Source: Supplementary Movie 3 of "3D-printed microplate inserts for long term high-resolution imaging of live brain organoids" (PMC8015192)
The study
The authors design 3D-printed inserts for 24-well plates that hold human brain organoids in fixed positions, and test whether whole living organoids can be cultured and imaged on them over long periods.

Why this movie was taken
It applies the inserts to a brain cancer model. Patient-derived glioblastoma stem cells expressing RFP (grey) were injected into a 30-day-old organoid grown from H9-GFP human embryonic stem cells on insert #2. Hoechst 33342, a nuclear stain (apparently the blue), was added for 20 min at 48 h after injection, then washed out. GFP is not listed among the channels recorded. Single confocal view, 20x objective; each frame is a maximum projection of 63 planes 2.409 µm apart (about 150 µm), every 30 min for 17.5 h. Acquired at 0.379 µm per pixel; the scale of this resized or cropped file is uncertain. No clock or scale bar is seen in the two frames checked. Thin coloured lines appear to be tracks of individual cells.

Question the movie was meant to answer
What do the injected tumour cells do within the organoid over this period, and can individual cells be followed?

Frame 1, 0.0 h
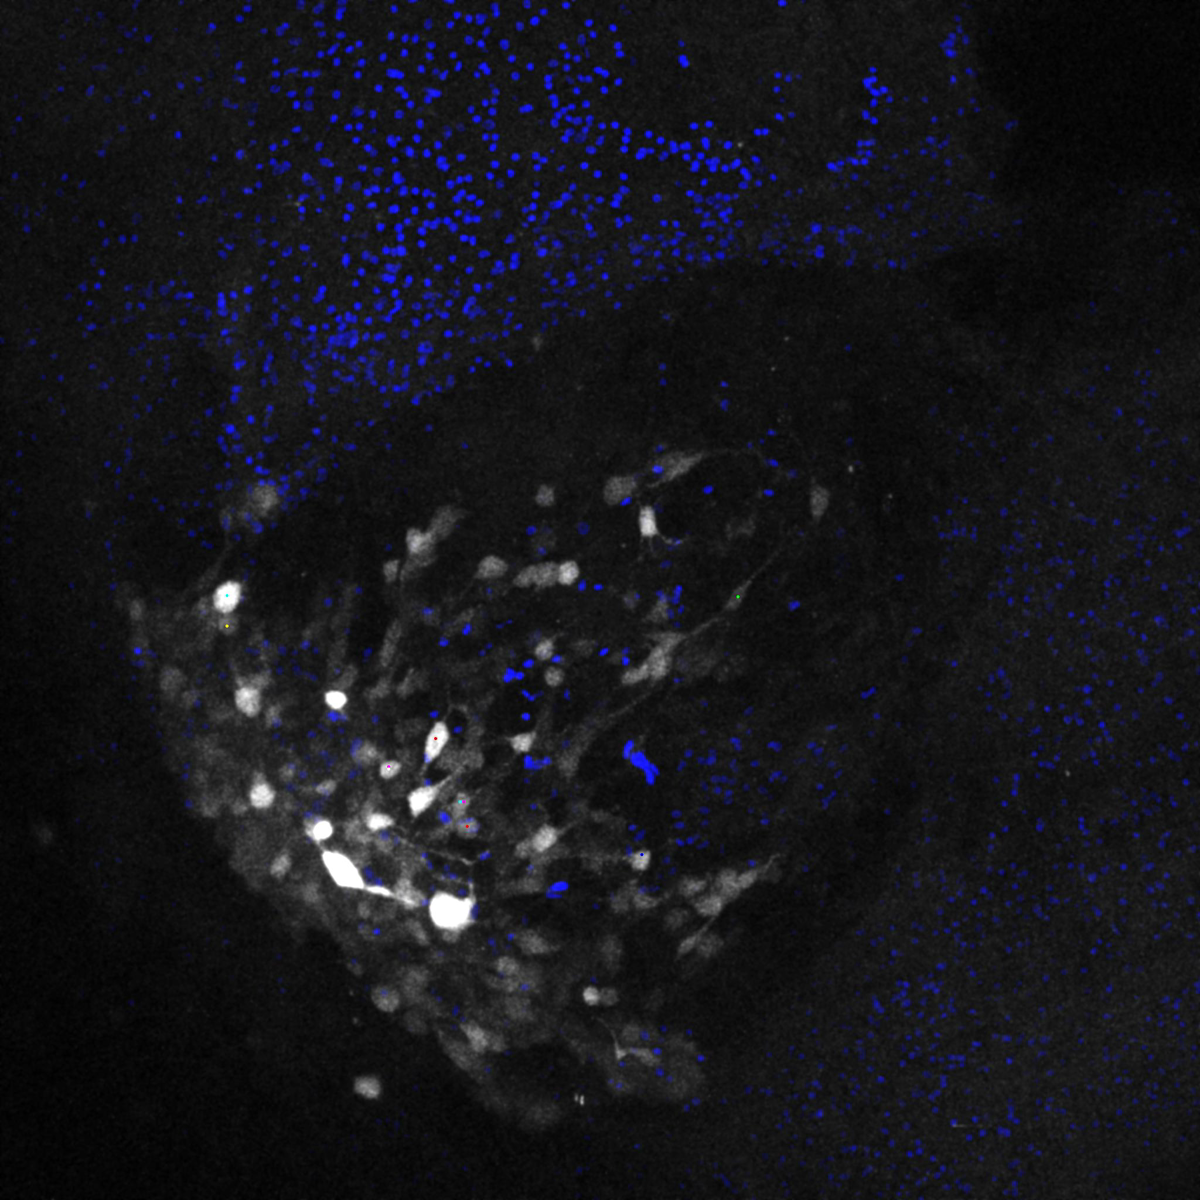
This is a tumour graft in living human neural tissue: patient-derived glioblastoma stem cells, reported by RFP, placed in a month-old organoid about two days earlier. Organoids of this age usually hold neural progenitors and young neurons but lack blood vessels and, largely, microglia, so the graft meets neural cells and matrix without circulation or much immune defence. In other models, glioblastoma cells invade by extending a leading process, gripping the surroundings and pulling the soma forward with actomyosin, often pausing to divide. The movie asks whether these cells move that way here and can be followed singly; dots already mark several.

The graft is still concentrated, with cells crowded along one margin and sparser ones farther in. Many are rounded, but others have spindle-shaped bodies and long, thin processes, several pointing away from the crowded edge, so they are polarised and probably probing for paths. Movement cannot be judged yet. Brightness differs widely, reflecting RFP level and depth. Hoechst marks dense host nuclei in the neighbouring lobe, whereas few lie around the graft; that zone may be a cavity, cell-poor tissue or simply poorly reached by the brief staining. Irregular Hoechst-bright clumps among the tumour cells may be dying cells or clustered nuclei.

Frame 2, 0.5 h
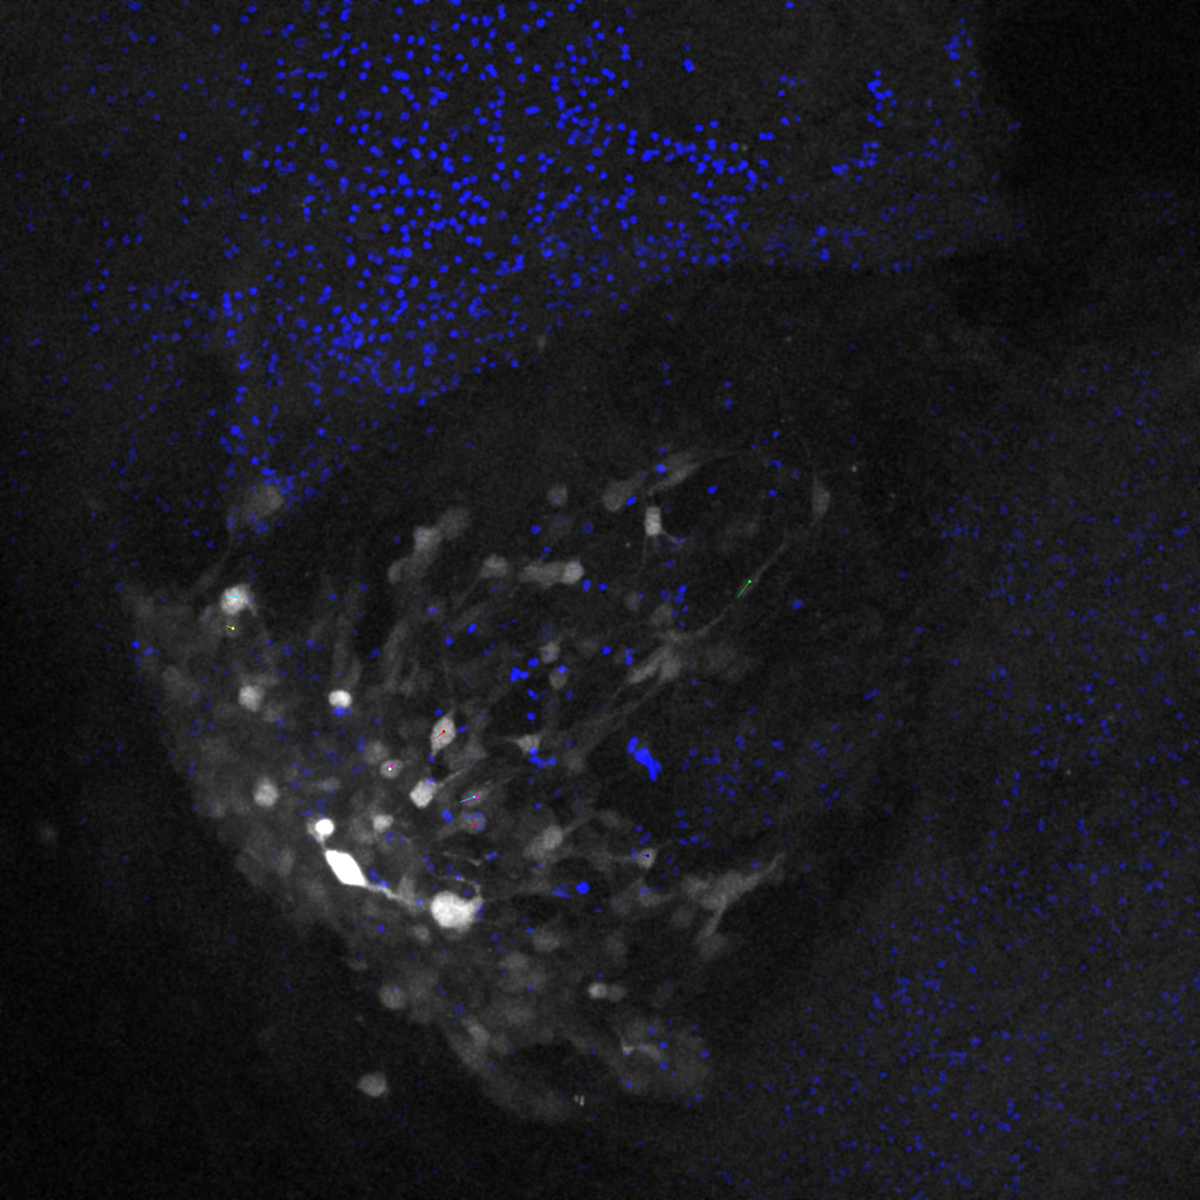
Over this half hour the tumour cells stay largely in place while a few adjust their shape. Most of the apparent movement is shared: host nuclei and tumour cells are displaced slightly together, so the short new tracks partly record tissue or stage drift. The clearest candidate for real motion is the tracked point on the long, thin process reaching toward an outlying cell, which advances farther than its surroundings; a small swelling or cell body is probably moving along that process. The tracked spindle cell in the graft's middle has become broader and shifted slightly along its long axis, consistent with early soma movement but too little to establish migration.

RFP-bright cells look dimmer by about a third while the cell-free background brightens by a similar fraction, so this is mostly a change in acquisition or display, not falling expression, and bleaching alone would not explain it. Beside one fading Hoechst-bright clump, a compact, round Hoechst-bright body now appears. It could be a condensed nucleus from a dying cell or shifted debris, and no division is evident.

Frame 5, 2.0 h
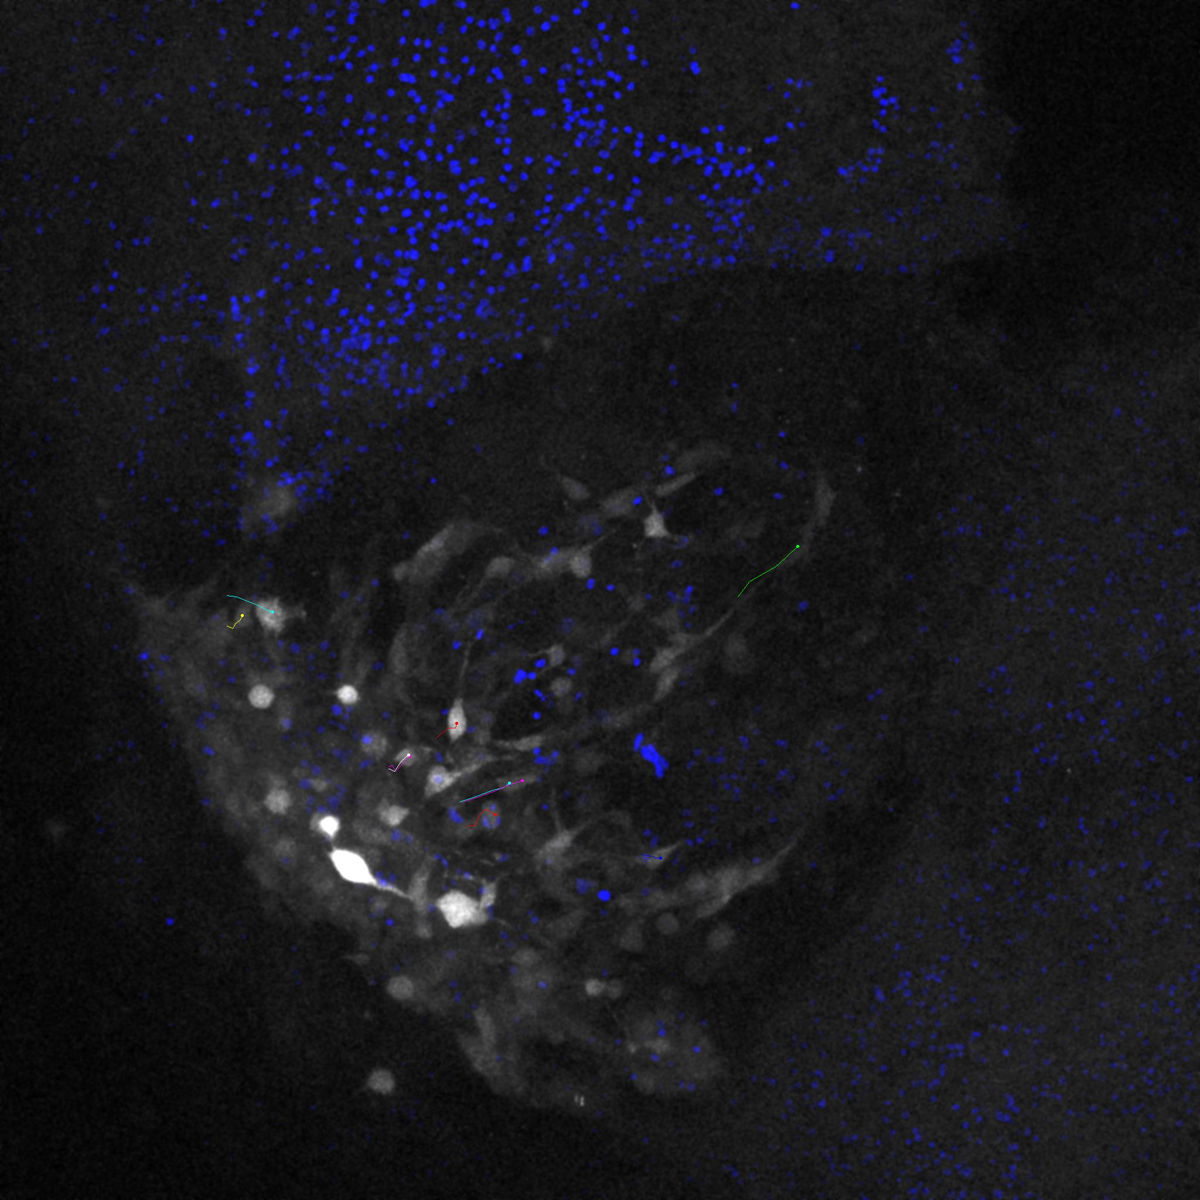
Individual tumour cells are now migrating through the graft while their neighbours stay put, so movement differs between cells and cannot be explained by drift alone. Near the graft's middle, a cell that already carried a short process at 0.5 h lengthens it up to 2.0 h, while its soma advances only slightly. This is process-first polarisation: actin and microtubules probably build the process before actomyosin moves the soma. Its neighbour, the tracked spindle cell, also holds a long process but barely advances.

A fainter elongated cell nearby moves faster along its own axis, mostly in the first half hour, then slows. A tracked cell near the host lobe shifts inward and roughens from round to ruffled, perhaps testing new contacts. The point on the long process has continued toward the outlying cell, supporting transport or migration along that path.

The brightest cell stays anchored. The compact Hoechst-bright body persists and shifts relative to the clump, so it may be debris or a dead cell pushed along by neighbours. No division is evident.

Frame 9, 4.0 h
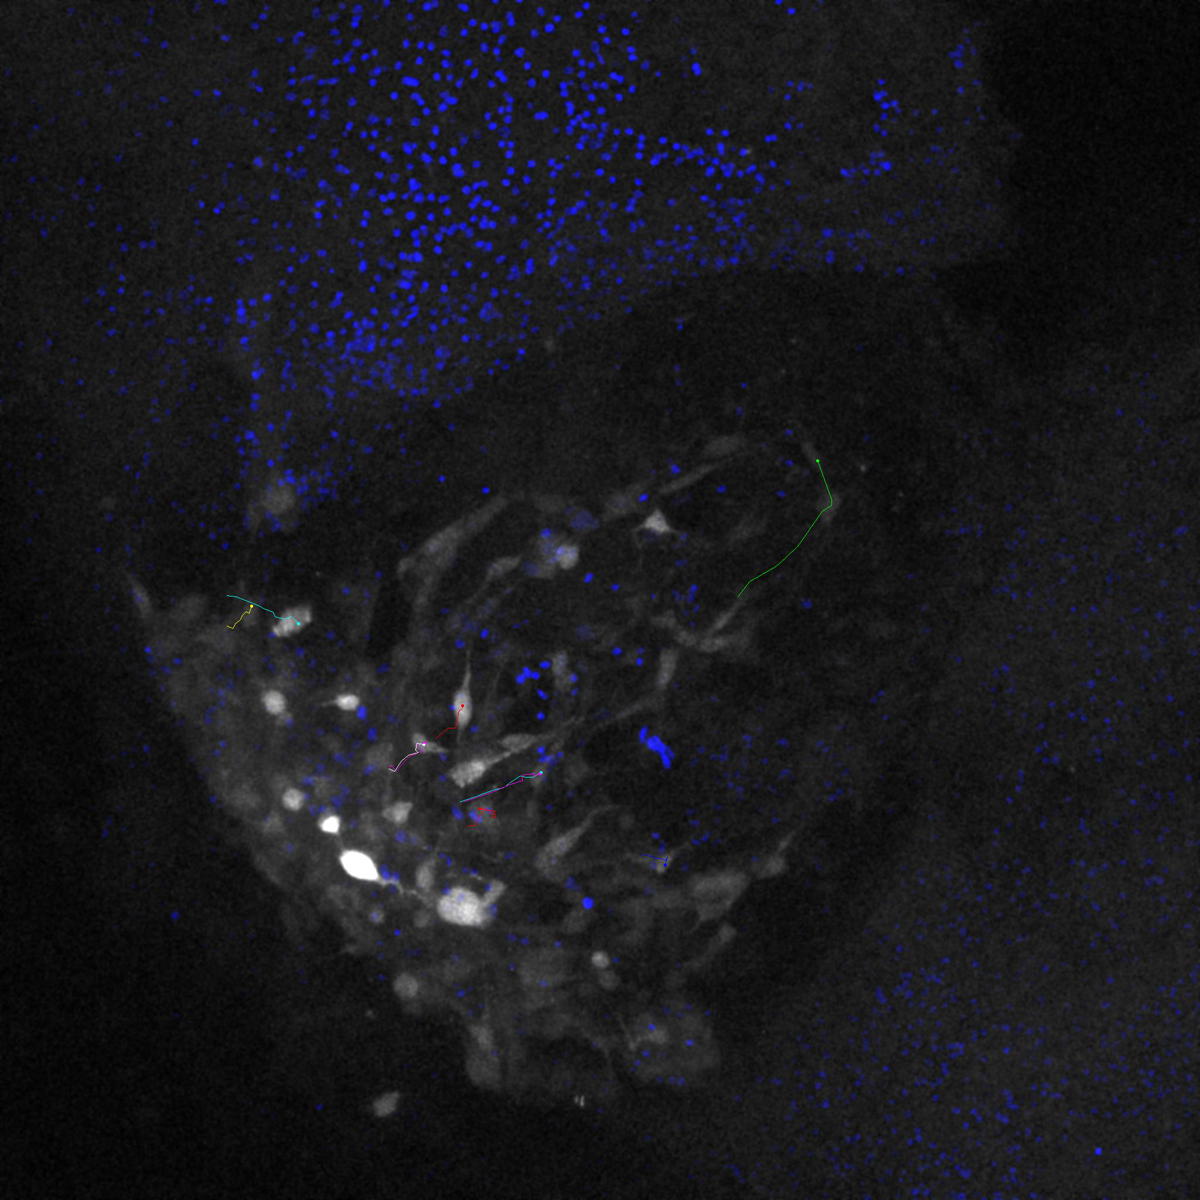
The soma has now caught up with its process: the mid-graft cell that polarised first keeps a long process until about 3.0 h while its body barely moves, then the body elongates along it and gathers farther forward by 4.0 h, beyond the small shared drift. This supports the extend-then-pull cycle, probably driven by rear actomyosin contraction once the front grips, though neither is labelled here.

Other cells show the steps are separable. A rounded cell nearer the crowded margin becomes spindle-shaped within half an hour and holds that shape without travelling, and the tracked spindle cell shifts early, then stops. The point on the long process reaches the outlying cell and pauses there from 2.5 to 3.5 h, then turns sharply along the graft's far edge. The visible outlying cell body stays at the turn, so the track has probably passed onto that cell's own process or onto another cell; contact guidance of one migrating cell is less well supported.

The compact Hoechst-bright body drifts one way and back, suggesting passive debris rather than migration. No clear division appears.

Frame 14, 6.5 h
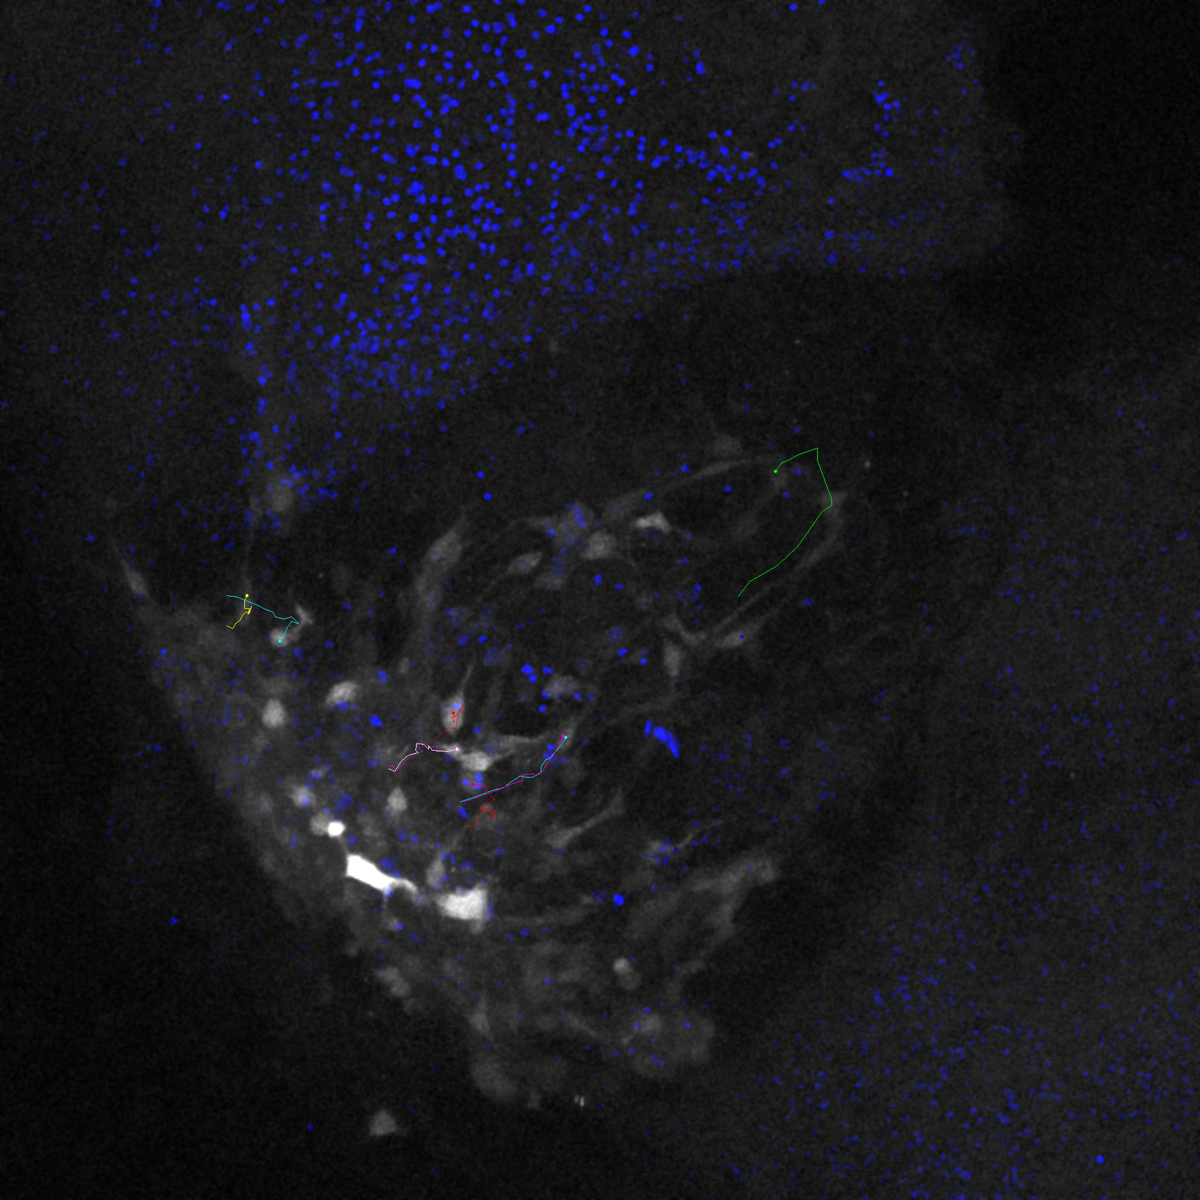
Tumour cells now show that polarity is reversible: they take processes back and rebuild them. The mid-graft cell beside the tracked spindle cell loses its long extension and rounds by 5.0 h, then stretches again, and by 6.5 h it spans between neighbours with processes on opposite sides. No two daughters appear, so this looks like a retract-and-retry step rather than division, probably through cycles of adhesion release and actin regrowth. The spindle cell shortens its process by 5.0 h, regrows it and hardly moves.

The brightest cell, until now anchored, stays oval until about 5.5 h, then its body elongates into its process toward the bright neighbour, with little net travel. Near the host lobe, the tracked cell compacts and turns back, leaving a fainter tail.

Two mid-graft tracks advance mainly after 5.0 h following a pause, supporting intermittent migration. From about 5.5 h a faint spindle-shaped body also moves toward the outlying cell along the path of the earlier tracked point, so the path may be a shared route. A round, faint object with several Hoechst spots lies against the mid-graft cell by 5.5 h; it could be a motile cell or remains of a dead one.

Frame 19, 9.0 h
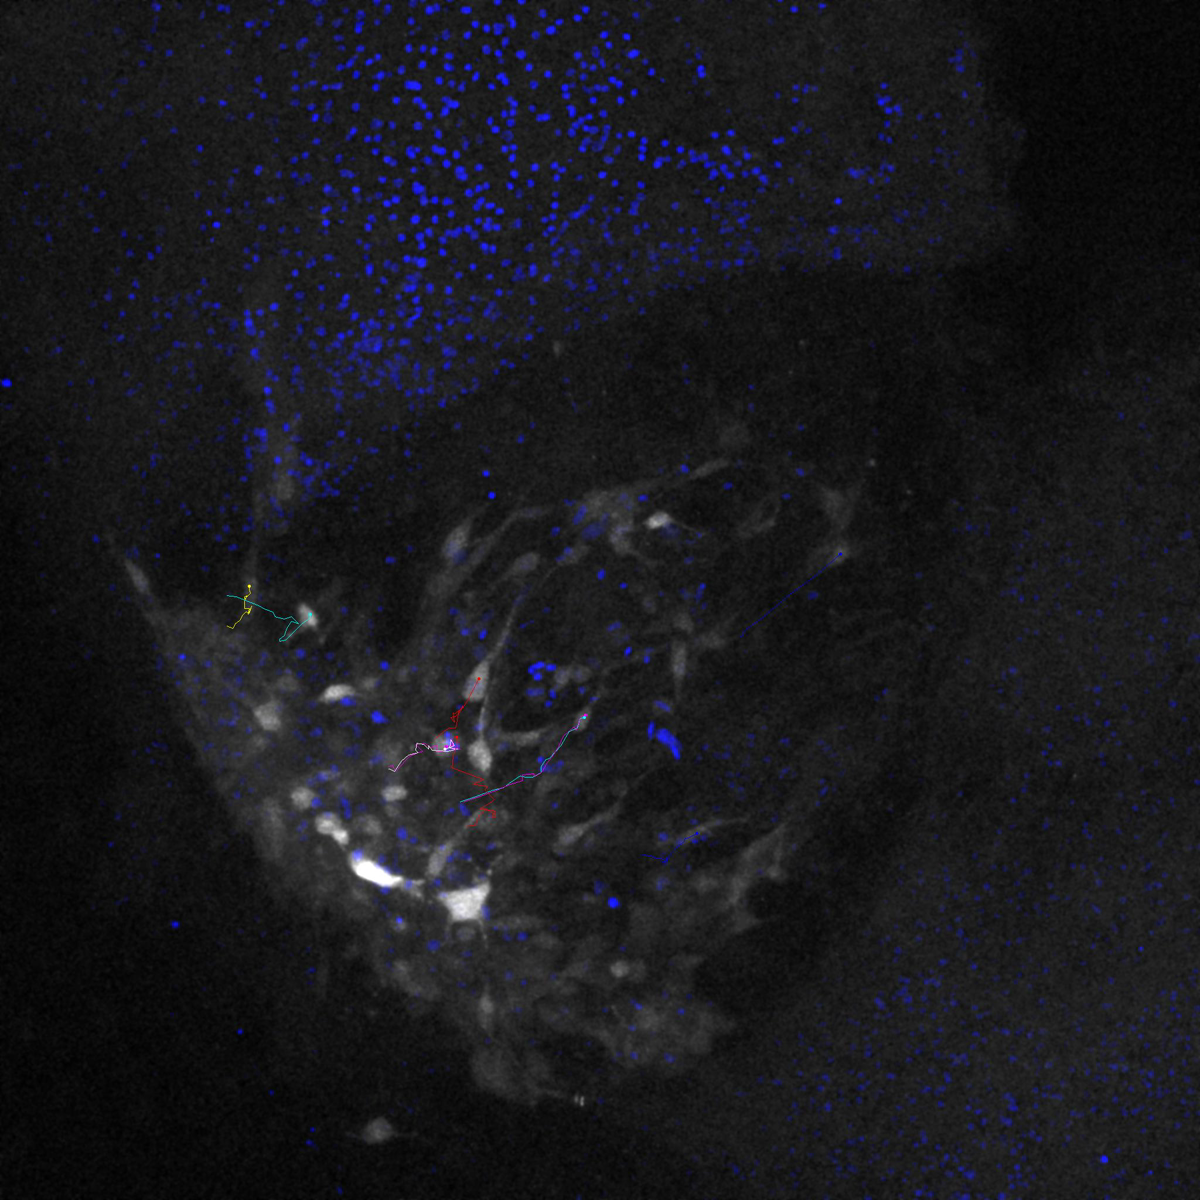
Polarity now becomes net movement in cells that had stalled, and the longest run is toward the graft's far edge. A faint tracked cell there barely moves until 7.0 h, then slides about three body lengths by 9.0 h, stretched along nearly the same path as the earlier tracked point, until it meets the outlying cell. A process or matrix fibre probably guides it, though neither is identified.

The tracked spindle cell holds position until about 7.5 h, then lengthens a process away from the crowded margin as its soma starts to follow, most clearly after 8.0 h. Its neighbour gives up its sideways span, compacts and reorients roughly parallel while keeping a side branch.

Near the host lobe, the tracked cell's soma moves by 8.0 h into its faint tail, so that tail was probably a usable process and its movement is back-and-forth.

A small, very bright cell beside the brightest one loses much of its RFP signal between 7.5 and 8.0 h while a dimmer body remains; membrane leakage is possible. The Hoechst-speckled object leaves the mid-graft cell and comes to overlie a small tumour cell, so their two tracks converge although they are probably separate objects. The old outlying track ends after 7.5 h.

